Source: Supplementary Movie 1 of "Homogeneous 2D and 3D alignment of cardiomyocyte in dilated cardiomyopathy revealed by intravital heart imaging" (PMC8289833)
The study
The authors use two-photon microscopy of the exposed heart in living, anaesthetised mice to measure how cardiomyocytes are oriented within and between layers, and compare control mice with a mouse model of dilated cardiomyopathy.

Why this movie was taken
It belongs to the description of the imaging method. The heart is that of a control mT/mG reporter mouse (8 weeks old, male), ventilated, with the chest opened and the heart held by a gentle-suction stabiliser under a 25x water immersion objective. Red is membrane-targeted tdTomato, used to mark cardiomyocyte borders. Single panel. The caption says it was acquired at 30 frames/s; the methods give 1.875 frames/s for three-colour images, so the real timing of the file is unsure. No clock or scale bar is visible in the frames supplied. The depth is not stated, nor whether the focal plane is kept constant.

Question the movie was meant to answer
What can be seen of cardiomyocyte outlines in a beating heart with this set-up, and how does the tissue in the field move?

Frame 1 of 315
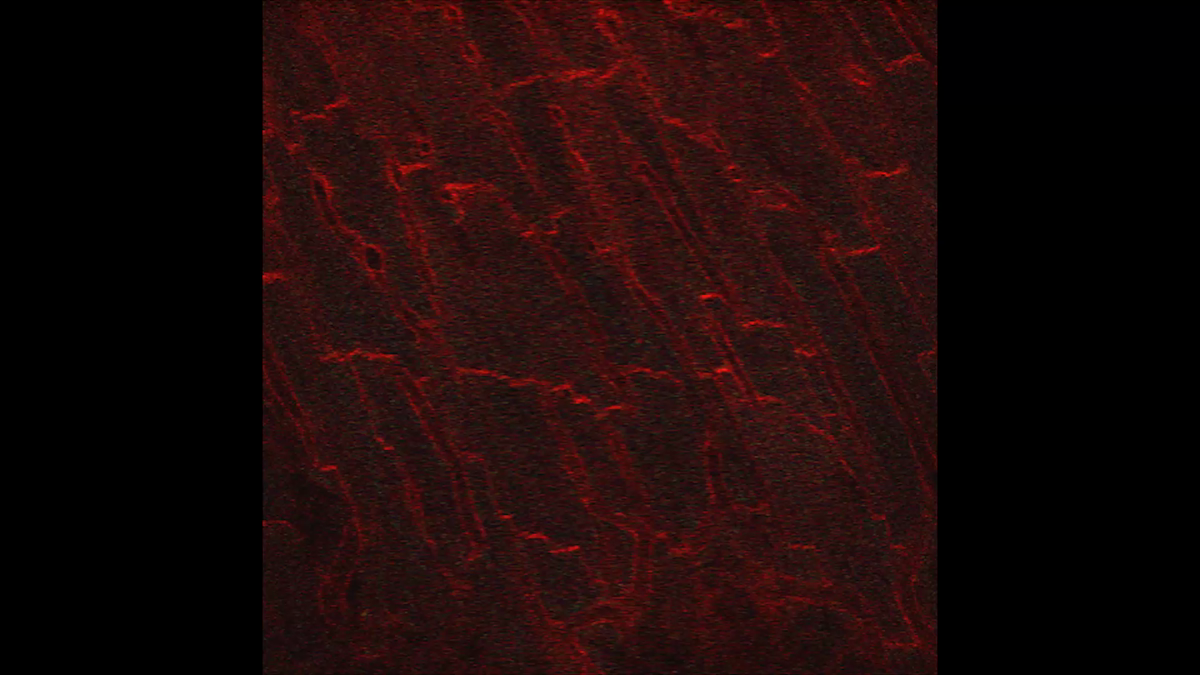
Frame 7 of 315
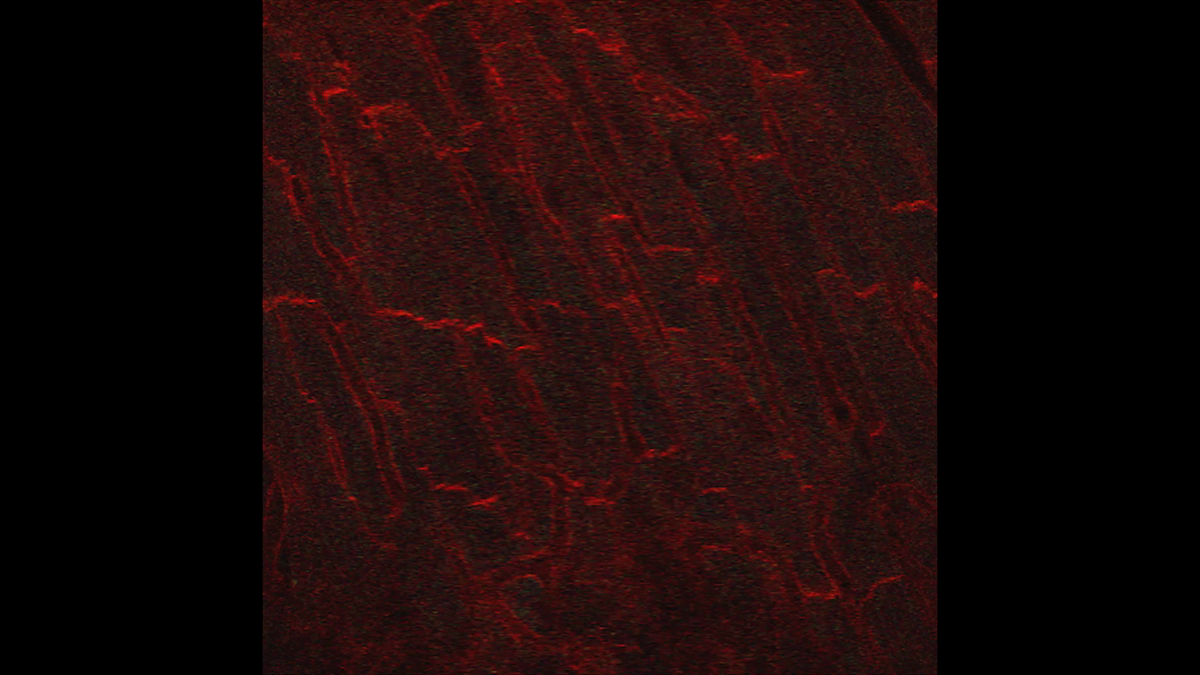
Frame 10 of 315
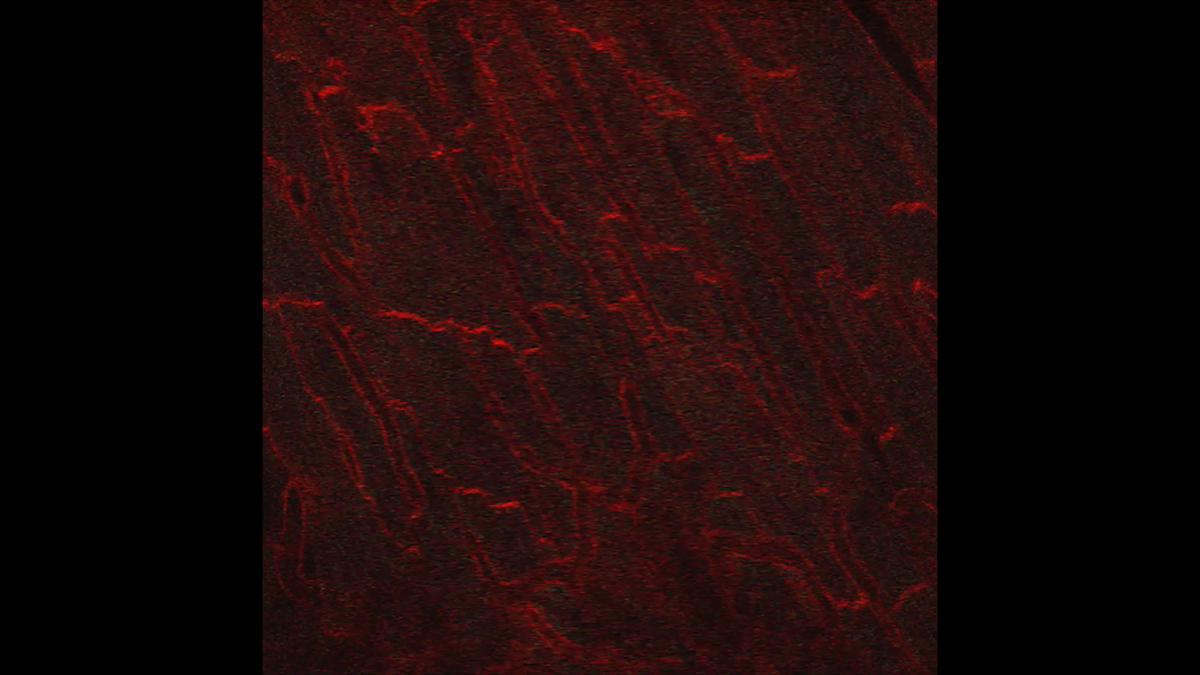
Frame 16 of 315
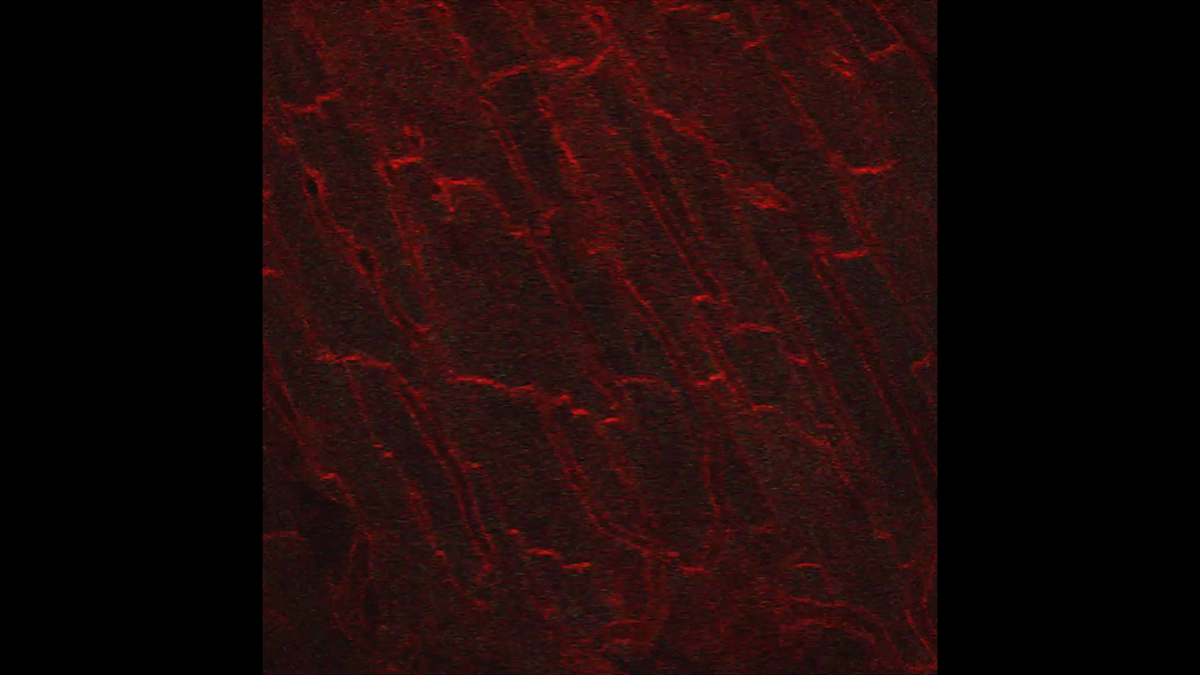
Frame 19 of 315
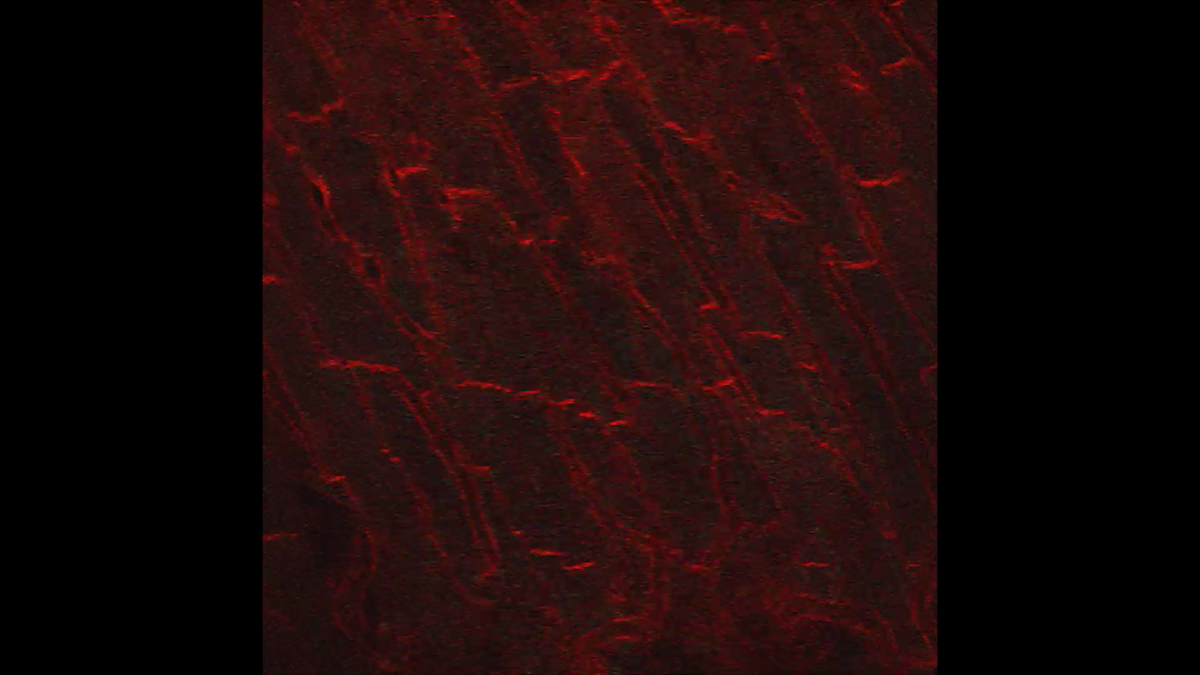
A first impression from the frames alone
The wall slides by nearly a fifth of the field, but the myocytes barely shorten. Seen: the wall moves far and returns in about 16 cycles, while disc spacing changes by only a few percent once row timing is allowed for (earlier notes). Known: freely contracting ventricular myocardium shortens along its cells by clearly more than a few percent per beat. Inference: either suction splints this patch while the rest of the heart drags it, or the motion is ventilation, or shortening is hidden by the few images per cycle and by depth change. The first possibility matters because cell geometry would then be measured in mechanically restrained myocardium. Strain against displacement could also help identify the driver when no ECG exists.

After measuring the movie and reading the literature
Held heart patch slides far, barely shortens
In the one patch of one living mouse heart filmed under a suction holder, the muscle slides by about a fifth of the picture in every cycle, at a rate that fits the heartbeat, yet in 16 of 16 cycles cell length differed by under 4% between the two resting positions, against 13-15% shortening published for a mouse heart under a holder without suction.

A suction-held patch of normal mouse epicardium slides a long way on every cycle but hardly changes length. The observation holds for this one field of one mouse; its cause is untested. No ECG, ventilator pause, suction series or unrestrained control exists for it, and none of the paper's four other movies is a second intravital time series.

The file contains 105 distinct images. The tissue moves with a period of 6.37 images for about 16.5 cycles, over 128 px, 18.9% of the field. Because the laser draws rows in turn, I tracked about 8,000 patches and gave each row its own time. Between the two plateaus, where tissue is nearly still, cell length differed by 0.1-3.4% in 16 of 16 cycles, whichever of three cell axes was used, with the displaced state longer. An injected 10% shortening, unknown to the search, was recovered (10.2-point change).

Some measurements limit this. Over the whole cycle the range reaches about 5 points, and its peak lies in fast phases where scan timing interferes. Halves of the field run from -0.7 to +3.9%, so strain is not uniform and I do not call it stretch. The optical plane changes somewhat.

What drives the sliding? At the captioned 30/s the rate is 283/min; the ventilator ran at 150/min, and the authors' remark that 0.53 s spans more than two cardiac cycles agrees. The heartbeat is likely, not proven. A small leftover rhythm may be ventilation or beat alternation.

Why so little shortening? Healthy mouse sarcomeres under a ring without suction shorten by 13-15%, and control mice here show about 58% fractional shortening by echo, in other conditions. Restraint is my best explanation (about 60%). Deep isoflurane or a low-strain site remain open, and papers on suction stabilisers describe visible contraction, which argues against restraint being complete.

In what I read and viewed, the paper does not measure this; it does name uneven stabilisation and averaging over beats as limits. Its still stacks look sharper than this motion would allow, so their motion may have differed. The nearest known result is about 32 um of cardiac in-plane sliding per axis under a glued window. Left as new is the pairing with near-constant cell length under suction: a modest caution, not a discovery.

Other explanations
1. Weak contraction under 3% isoflurane with open chest, or a naturally low-strain site (about 20%). For: dose in Methods; site not stated in the passages read. Against: 13-15% sarcomere shortening in stabilised healthy mouse hearts; about 58% fractional shortening in control mice by echo, in different conditions. Not excluded and may add to restraint.
2. Row scan, sparse sampling or depth change hides normal shortening (about 10%). Against: plateaus need almost no row-timing correction, 16 cycles agree, a blind 10% is recovered; hiding 10% by tilt needs about 25 deg (inference). For: the plane does change (correlation 0.70 to 0.59); a brief peak during fast motion is partly confounded with timing.
3. Ventilation drives the sliding (about 8%). For: at about 15 images/s the cycle would be about 141/min, near the ventilator's 150. Against: caption says 30/s, and the large peaks form one harmonic series, with no second strong rhythm.
4. Compression artefact (under 2%): repeats in 16 of 16 cycles.

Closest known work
Nearest: PMC6079295 (opened in passages). Mouse heart under a glued window, 30 frames/s, ECG: displacement about 32 um on each in-plane axis with the cardiac cycle, 3.9 um in depth; respiration mainly out of plane, 9.5 um. Same: large cardiac in-plane sliding under a window. Differs: glue, not suction; no along-cell strain in the passages seen. Left as new: the paired strain figure for one suction-held patch.
PMC9424828 (passages): two-photon, ECG-synchronised, stabiliser without suction; sarcomeres 2.08 to 1.81 um, about 13-15% in healthy mice, about 8% after infarction; displacement cut to a few micrometres; says suction devices suppress motion as much as possible. Opposite pattern. It measures sarcomeres, I measured field strain.
PMC6207786 (passages): rat suction stabiliser from the work the source cites as its own; removes translation and maps local contraction in relative units, and describes contraction under suction as visible, which speaks against full restraint.
PMC4428079 (passages): review; strong restraint harms physiology, yet single-myocyte sarcomere shortening is seen under stabilisation.
PMC11367956 (passages): suction window; says contractile movement persists in a well-stabilised heart, no strain seen.
PMC13057215 (passages): cryofixed rat subepicardium, 1.93 um diastole to 1.57 um systole.
PMC4692490 and PMC3786172 (the original mouse suction stabiliser) could not be opened.

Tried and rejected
Whole-frame registration: poor correlation (0.2-0.3) in displaced frames because of row-scan shear; replaced by strips and patches. Count of 121 images rejected: re-compressed holds; true count 105. First patch tracking gave no output. First blind positive control failed through my coding error (start points added twice, 30 patches left); repeated correctly. Scan duty from the movie alone: shallow minimum, so moving-phase strain is given as a range. Leftover rhythm: best 0.0755, half heart rate 0.0785, ventilator 0.0833 cycles per image; not separable. Searches for stabiliser strain, in vivo sarcomere length and mouse epicardial strain gave no direct match on suction restraint.

